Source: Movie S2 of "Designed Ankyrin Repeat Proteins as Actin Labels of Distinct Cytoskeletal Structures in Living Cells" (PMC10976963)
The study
The authors select DARPins, small synthetic binding proteins, against purified actin, put fluorescent versions into living cells, and compare where different clones go.

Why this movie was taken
It is one of a pair comparing two DARPin clones in cells on soft silicone elastomer. Earlier work reported that U2OS cells on this material do not polarize and form lamellipodia around their perimeter. Here a live human osteosarcoma U2OS cell expresses clone 1784_A7 fused to mEGFP; no drug treatment is mentioned. Top row: whole cell, with mEGFP-DARPin fluorescence in a black-red-yellow-white colour scale (presumably brighter means more signal), what appears to be transmitted light, and their overlay. Bottom row: the same three views enlarged, apparently from the white box. The printed clock runs from 0 to 29 min over 60 frames, so about 0.5 min per frame (inferred). Scale bar length is not stated.

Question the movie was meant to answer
Where in the cell is this DARPin's signal found, and how does it change over time as the cell edge moves?

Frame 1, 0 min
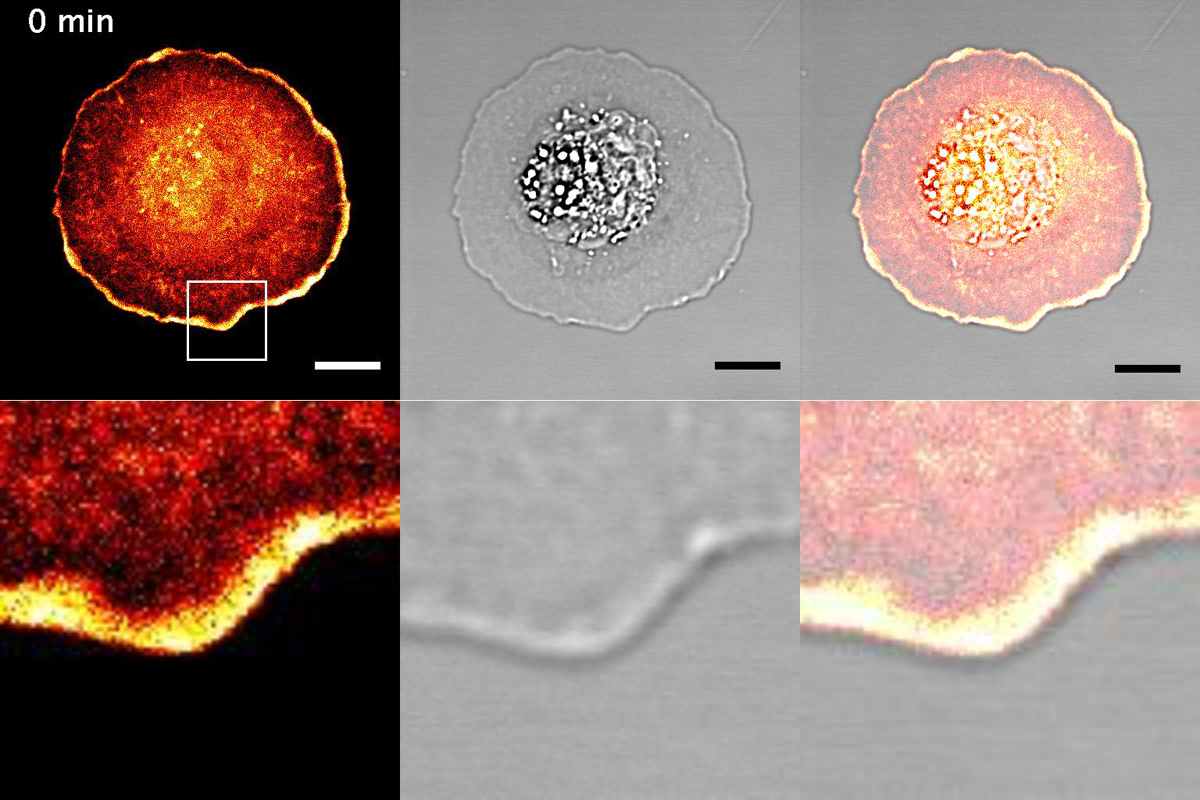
This U2OS cell has spread into an unpolarized disc, with a thick, organelle-packed centre surrounded by a broad, thin sheet and no distinct front or rear. In such cells, Arp2/3-branched actin filaments typically grow against the membrane in a narrow lamellipodium, flow inward, and are disassembled or reorganized into the contractile networks of the lamella. Protrusion occurs where assembly outpaces this inward flow. The DARPin was selected to bind actin, so its mEGFP signal reports where binding sites accumulate, on top of any unbound probe filling the cytoplasm.

The DARPin is already concentrated in a thin, uneven rim around nearly the whole perimeter, as expected if it binds lamellipodial actin. The signal drops sharply just behind the rim, then rises toward the centre, where greater cell thickness and diffuse probe probably contribute. No clear stress fibres or arcs stand out; they may be sparse on this soft elastomer, or this clone may bind them poorly. In the enlarged region, the rim follows a blunt bulge of the edge and broadens in places. Transmitted light shows a ridge there too, so local thickening or ruffling could add to the brightness. One frame cannot show whether the bulge is advancing or withdrawing; the movie will test whether DARPin enrichment follows edge movement.

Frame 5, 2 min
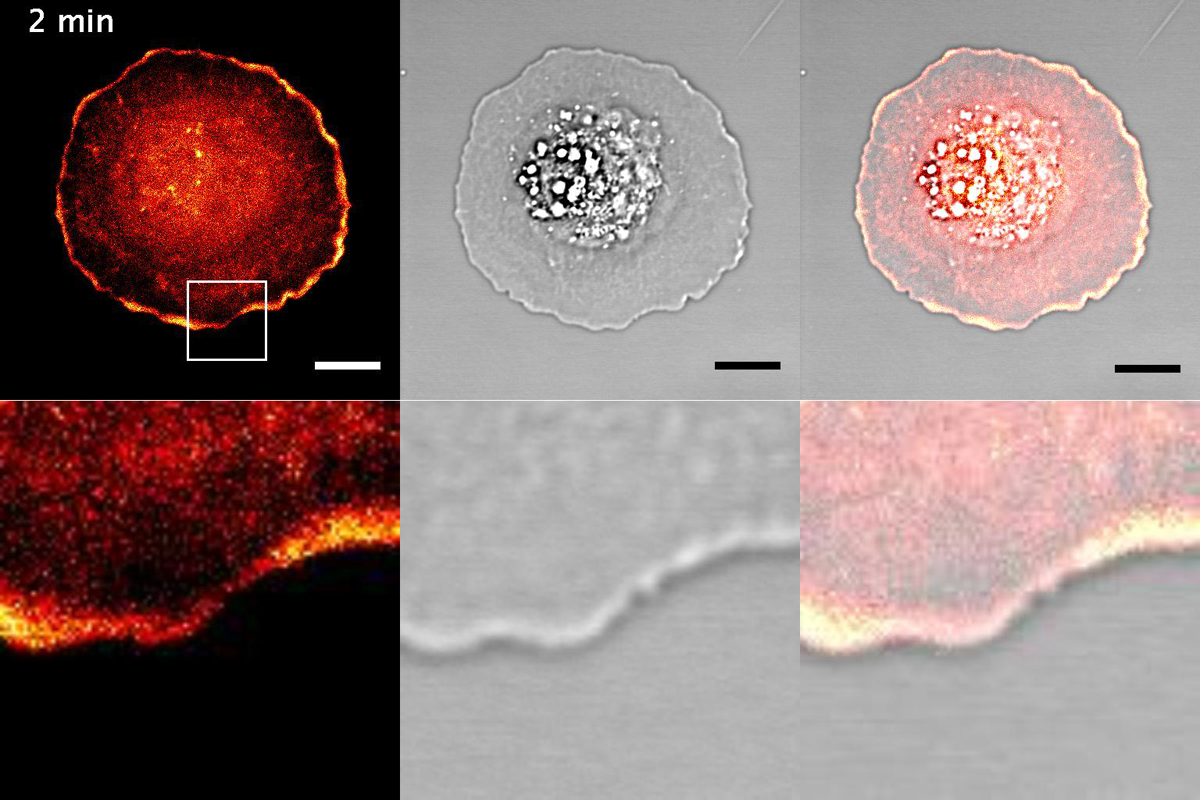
The bulge is being remodelled rather than extended as a unit. Its steep flank draws back toward the cell body while the edge on either side creeps outward, so the contour flattens. The DARPin rim changes with it: on the flank it is bright at first, thins by about 1.5 min and is nearly gone at 2 min, yet stays broad along both advancing neighbours. This fits a lamellipodial actin network that still assembles at the neighbours but has probably stalled on the flank, where inward flow and disassembly would strip away filaments faster than they are replaced. Transmitted light still shows a continuous, slightly notched edge there, so the actin signal has been lost without loss of the cell margin.

The whole cell also dims, interior included, probably from bleaching or focus drift, but that cannot explain a gap between two bright stretches. Flattening of a thick ruffle could still contribute.

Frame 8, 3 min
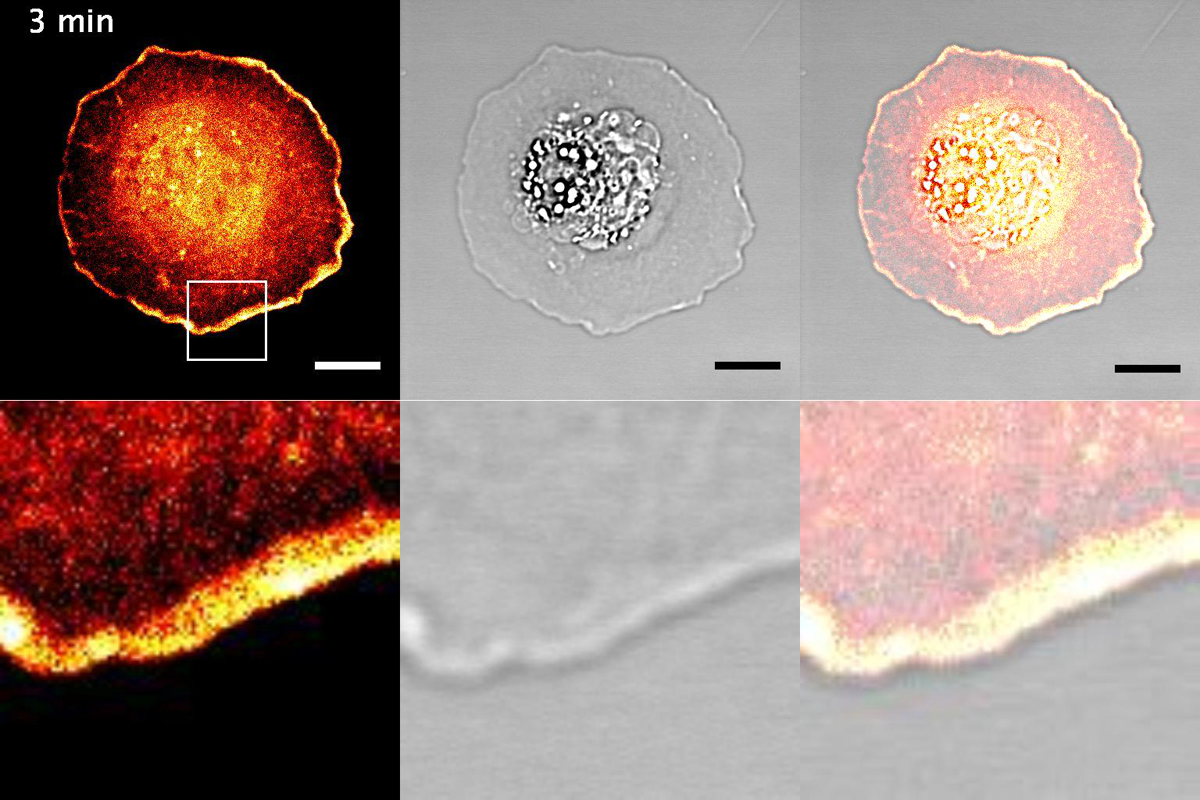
The stalled flank of the bulge has restarted protrusion, and the DARPin returns to it as it does. At first the flank stays thin and dim between its brighter neighbours. Within about a minute a continuous rim fills it, then broadens as the edge moves outward, straightening the concave contour. This probably reflects renewed Arp2/3-driven assembly, spreading from the active neighbours or starting locally, that again outpaces inward flow. It supports lamellipodial actin as the target, since signal was lost and regained at the same margin.

The cell interior also brightens abruptly while the central organelles change appearance, so focus drift, rather than bleaching, now better explains the earlier dimming. Focus alone cannot refill the flank, which was still faint just after that jump. On the bulge's other side, an intense patch coincides with a transmitted-light ridge, perhaps a small ruffle where thickness adds signal. Faint radial streaks behind parts of the rim could be actin bundles or membrane folds.

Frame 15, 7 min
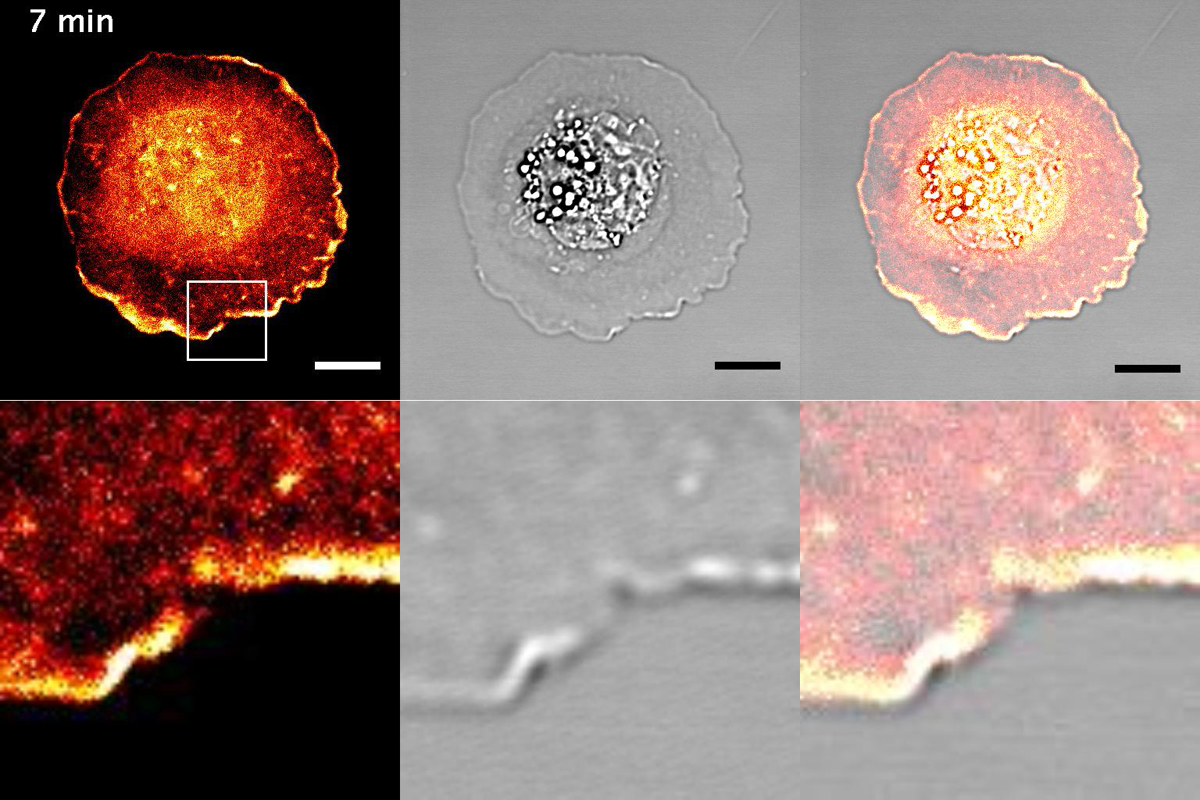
The flank has switched from protruding back to withdrawing, turning a smooth slope into a step, in two bouts rather than one. After a brief advance, its upper part and the neighbour toward the cell's right side draw inward by 5 min behind a strong transmitted-light ridge. Half a minute later that ridge has subsided, a new one lies along the bulge's tip, and the neighbour regains ground. From about 6 min the flank withdraws again, more deeply, while the bulge's tip ends further out. This fits neighbouring stretches of lamellipodium cycling independently, with inward flow locally overtaking assembly.

Unlike in the earlier stall, the flank stays intensely DARPin-rich for much of this withdrawal. Transmitted light shows a ridge at the same place in each bout, so the lamellipodium has probably buckled or folded into a ruffle, stacking actin and cytoplasm in the light path. Only by 7 min does a gap open at the step's inner corner, where transmitted light still shows a margin, probably because that network has disassembled or flowed away. DARPin brightness therefore does not simply report protrusion, and my earlier link between withdrawal and signal loss needs that qualification.

Elsewhere, the perimeter has become more scalloped, and a broad DARPin-rich band lies along the neighbouring lower margin, so remodelling extends beyond this flank.

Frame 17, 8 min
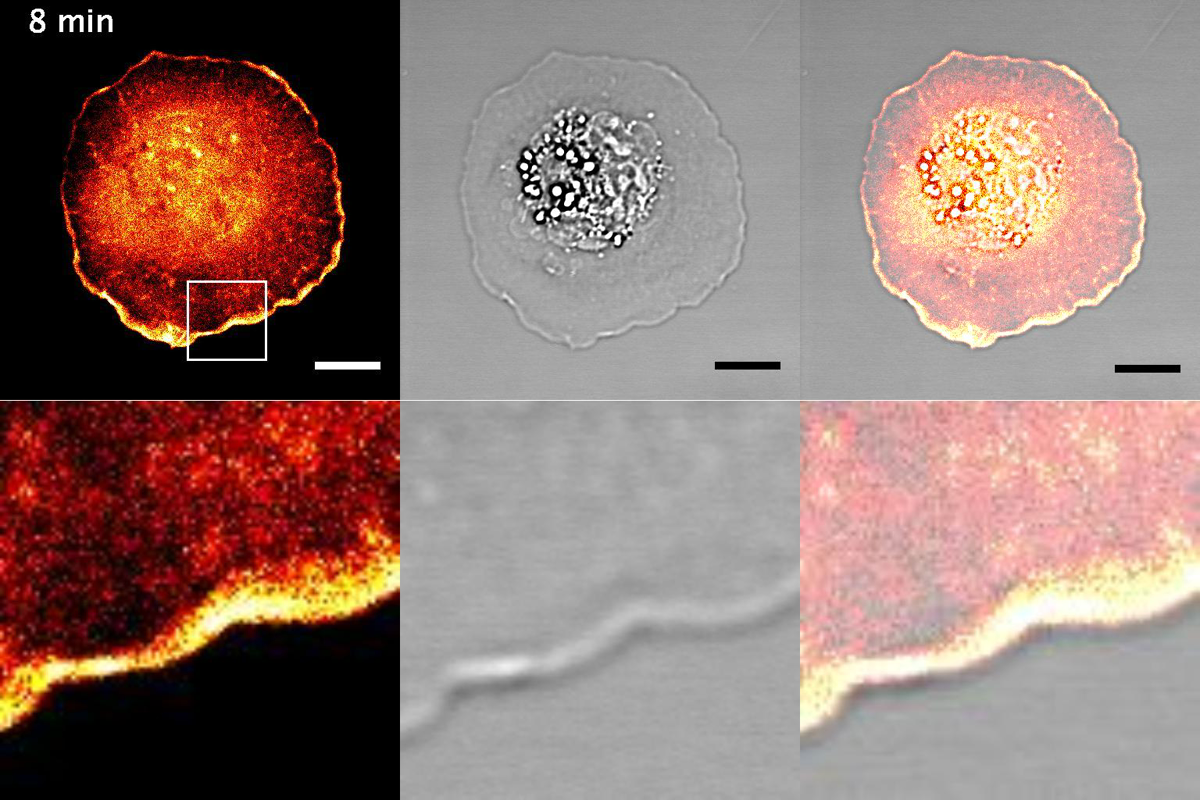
The flank has re-entered protrusion, repeating the earlier stall and recovery. The folded, DARPin-rich stretch is lost first: within about half a minute its transmitted-light ridge subsides and its signal falls to a thin, dim strip, as expected if the ruffle flattened or its actin was disassembled. By 8 min a continuous DARPin rim refills this strip and the former gap as the margin moves outward, while the neighbour toward the cell's right side advances behind a broad band. Renewed actin assembly probably outpaces inward flow here.

That advancing band has only a modest, smooth transmitted-light ridge, so thickness alone explains its brightness poorly; this strengthens the case for lamellipodial actin. At the bulge's shoulder, by contrast, the edge withdraws while the rim is narrow, bright and ridged, again suggesting a fold.

The bulge's tip has shifted along the perimeter away from the flank and carries an intense patch, while several scallops on the cell's right side have smoothed out. Protrusion is thus redistributed locally, without the cell polarizing.

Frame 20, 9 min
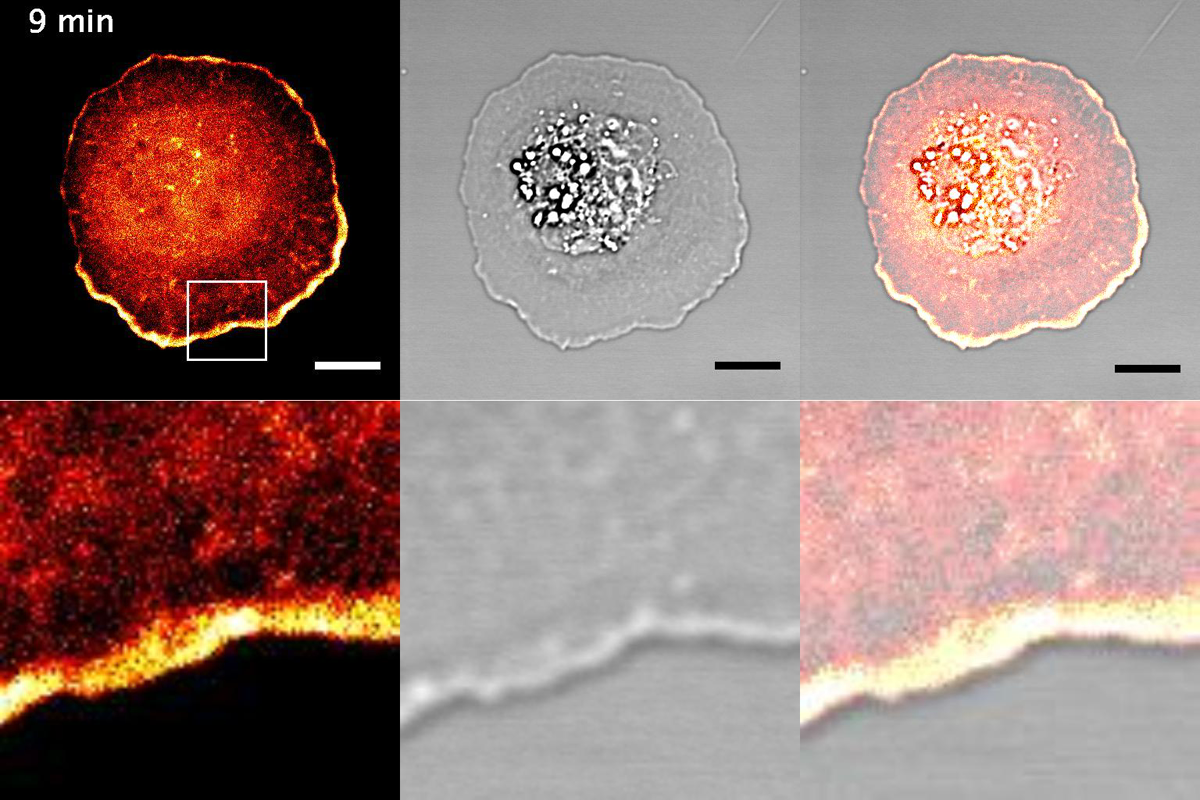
Protrusion sweeps back across the step, with three neighbouring stretches of the edge taking turns. The shoulder, withdrawn and narrowly ridged at 8 min, re-extends first: within about half a minute its ridge subsides and a broad DARPin band replaces it. The flank briefly thins again, so the refill noted at 8 min was not yet stable, then broadens and creeps outward. The neighbour toward the cell's right side advances throughout. DARPin enrichment again accompanies renewed protrusion, probably reporting restored Arp2/3-driven assembly.

Where the advancing flank and neighbour now meet in a shallow notch, an intense patch coincides with a compact transmitted-light ridge that soon weakens and shifts toward the flank. This is probably a small ruffle, perhaps formed as the two lobes crowd together, so thickness likely contributes there.

The lower-right perimeter also bulges out behind a bright band. The cell interior dims while these rims stay bright, which argues against simple cytoplasmic filling, although a focus change probably contributes.

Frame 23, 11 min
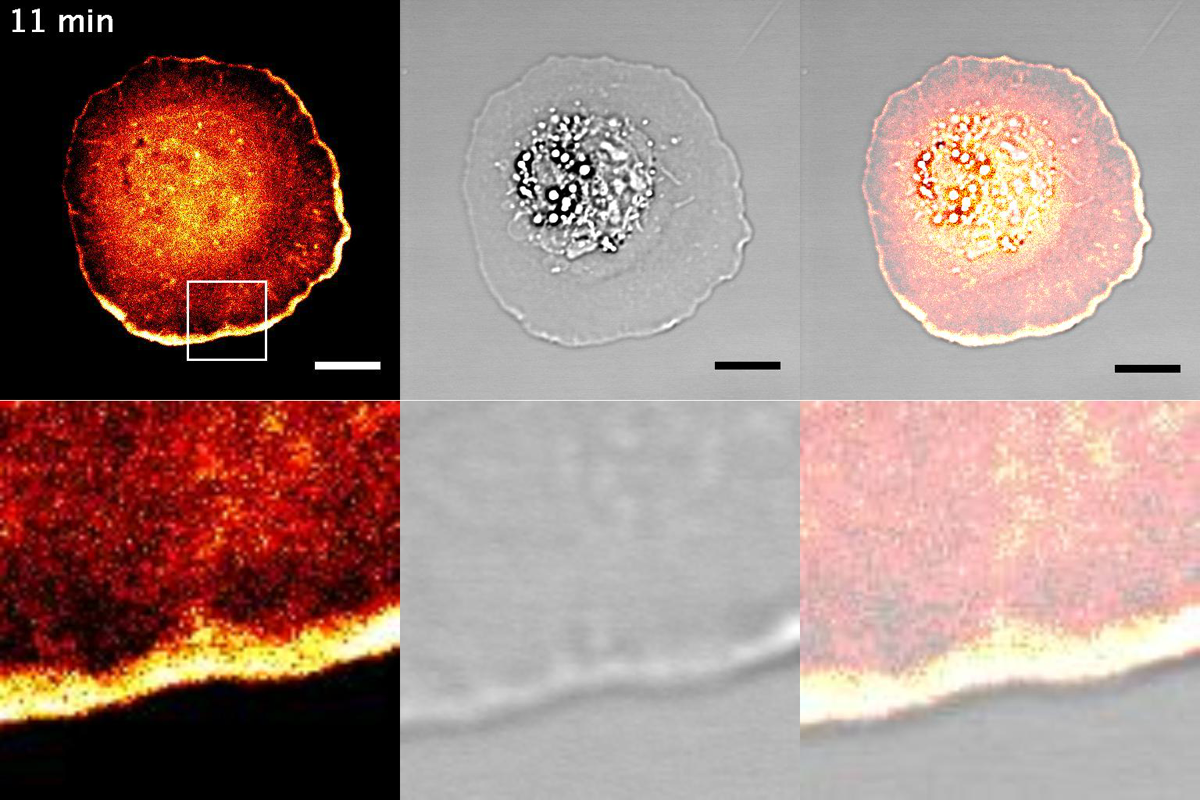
The notch between the flank and its neighbour toward the cell's right side now protrudes and fills in, smoothing the step into a gentle slope. The advance is staggered. The notch moves first, while the flank thins once more, then the flank broadens and follows, and by 11 min one continuous DARPin band spans all these stretches. Branched assembly has probably restarted across the whole segment.

At the notch, the patch I attributed partly to ruffle thickness stays bright as its transmitted-light ridge fades, so dense actin explains it better. A focus shift may exaggerate that fading, since the cell centre brightens and organelles change appearance. A small DARPin-rich spur trails inward behind the filled notch, possibly actin left behind or flowing rearward, or a residual fold.

The neighbour's far end gains the least ground by 11 min and turns bright and ridged, as before earlier folds. Scallops toward the lower left smooth out, while a lobe at the lower right becomes more pointed and ridged. The cell remains unpolarized.

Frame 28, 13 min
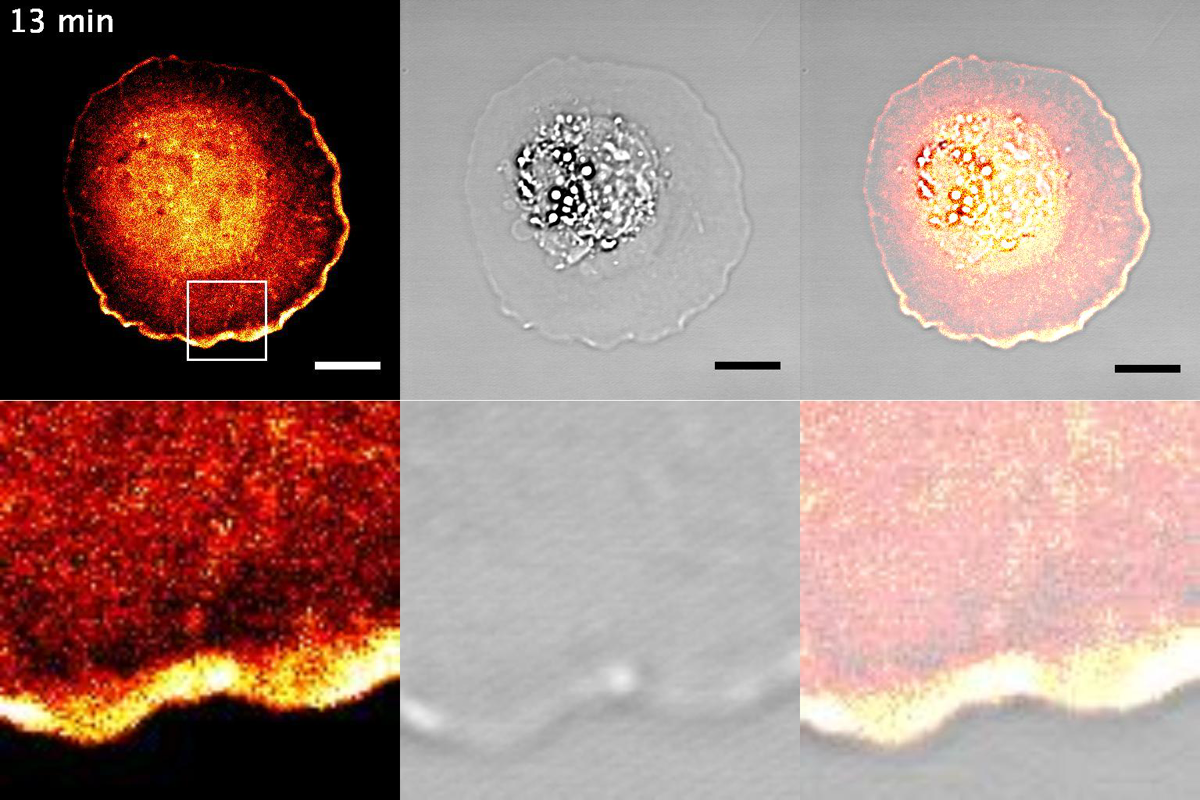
The margin does not hold the smooth front of 11 min; it splits again into independently cycling lobes. The lobe toward the cell's right side pushes out first behind a broad DARPin band. By about 12 min it has pulled back into a straight, narrow, intense rim with a strong transmitted-light ridge, probably because the lamellipodium buckled or folded. Half a minute later the ridge has weakened and much of this stretch is thin and dim, then by 13 min it refills and protrudes. This sequence of advance, fold, thinning and renewed advance takes about a minute and a half, probably reflecting shifts between actin assembly and inward flow or membrane lifting. The refilled lobe ends further out than at 11 min, so the cycle gains ground rather than cancelling out.

The neighbouring flank is out of phase: it extends as the first lobe weakens, thins as that lobe recovers, then pushes out again. The new notch between them carries an intense patch with a compact transmitted-light spot, so thickness again probably adds to the actin signal there.

Around 12 min a DARPin-rich spot appears behind the rim, matched in transmitted light; it may be a vesicle or ruffle remnant.

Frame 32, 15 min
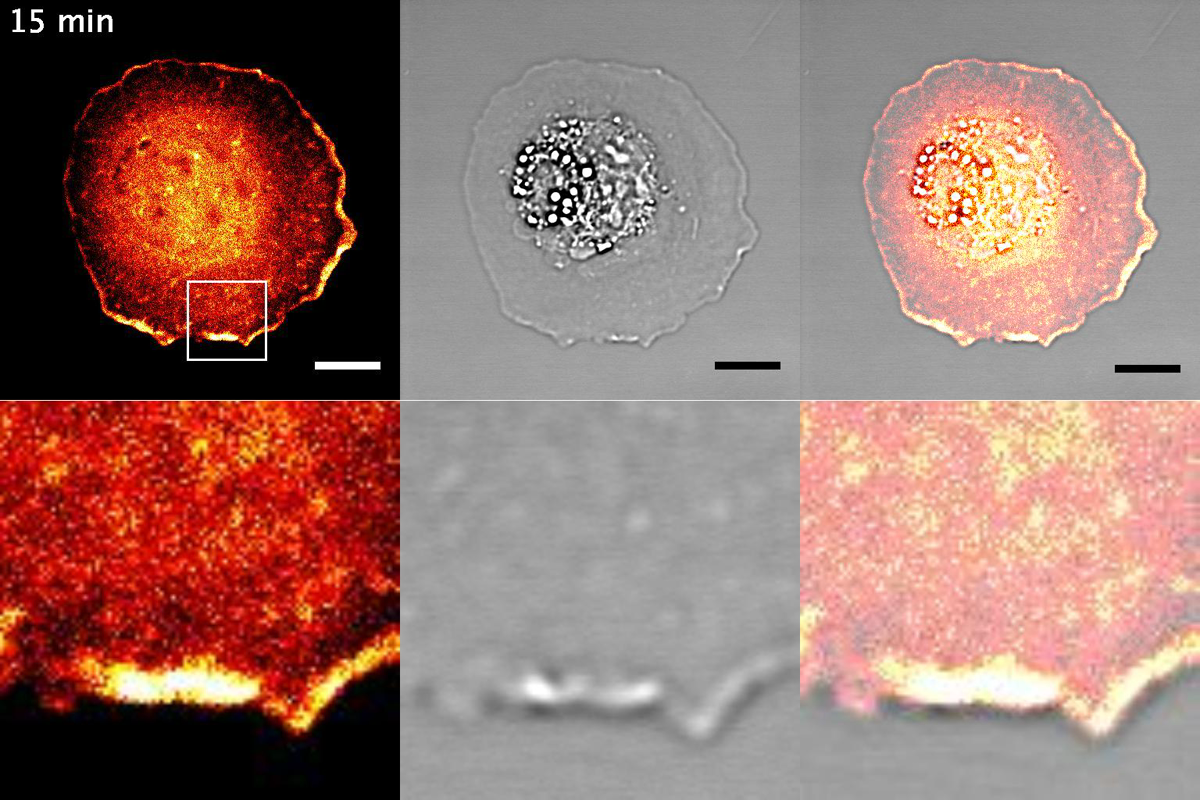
The two lobes stay out of phase, and the one toward the cell's right side now goes from advance to folding. The flank withdraws first, thinning to a dim strip by 14 min, while that lobe pushes out behind a broad DARPin band. As the flank refills, the rim on the lobe's far side splits into two DARPin-rich strands around a darker gap, both matched by transmitted-light ridges. The inner strand lies inside the former edge and has vanished about half a minute later, leaving only the outer rim. Probably a ruffle lifted and moved rearward while actin assembly maintained a margin in front, then flattened or disassembled.

By 15 min the stretch between flank and lobe is a straight, intense bar with a strong ridge, so folding probably adds to its actin signal. Beside it the flank has dimmed again into a gap, and the lobe narrows to a point. Another pointed projection grows on the cell's right side.

The lamella behind this margin brightens at 15 min while the cell centre barely changes, so a whole-cell focus shift explains that poorly; probe released from the lost rim actin is one possibility. A diffuse brightening could not produce the neighbouring bar and gap.

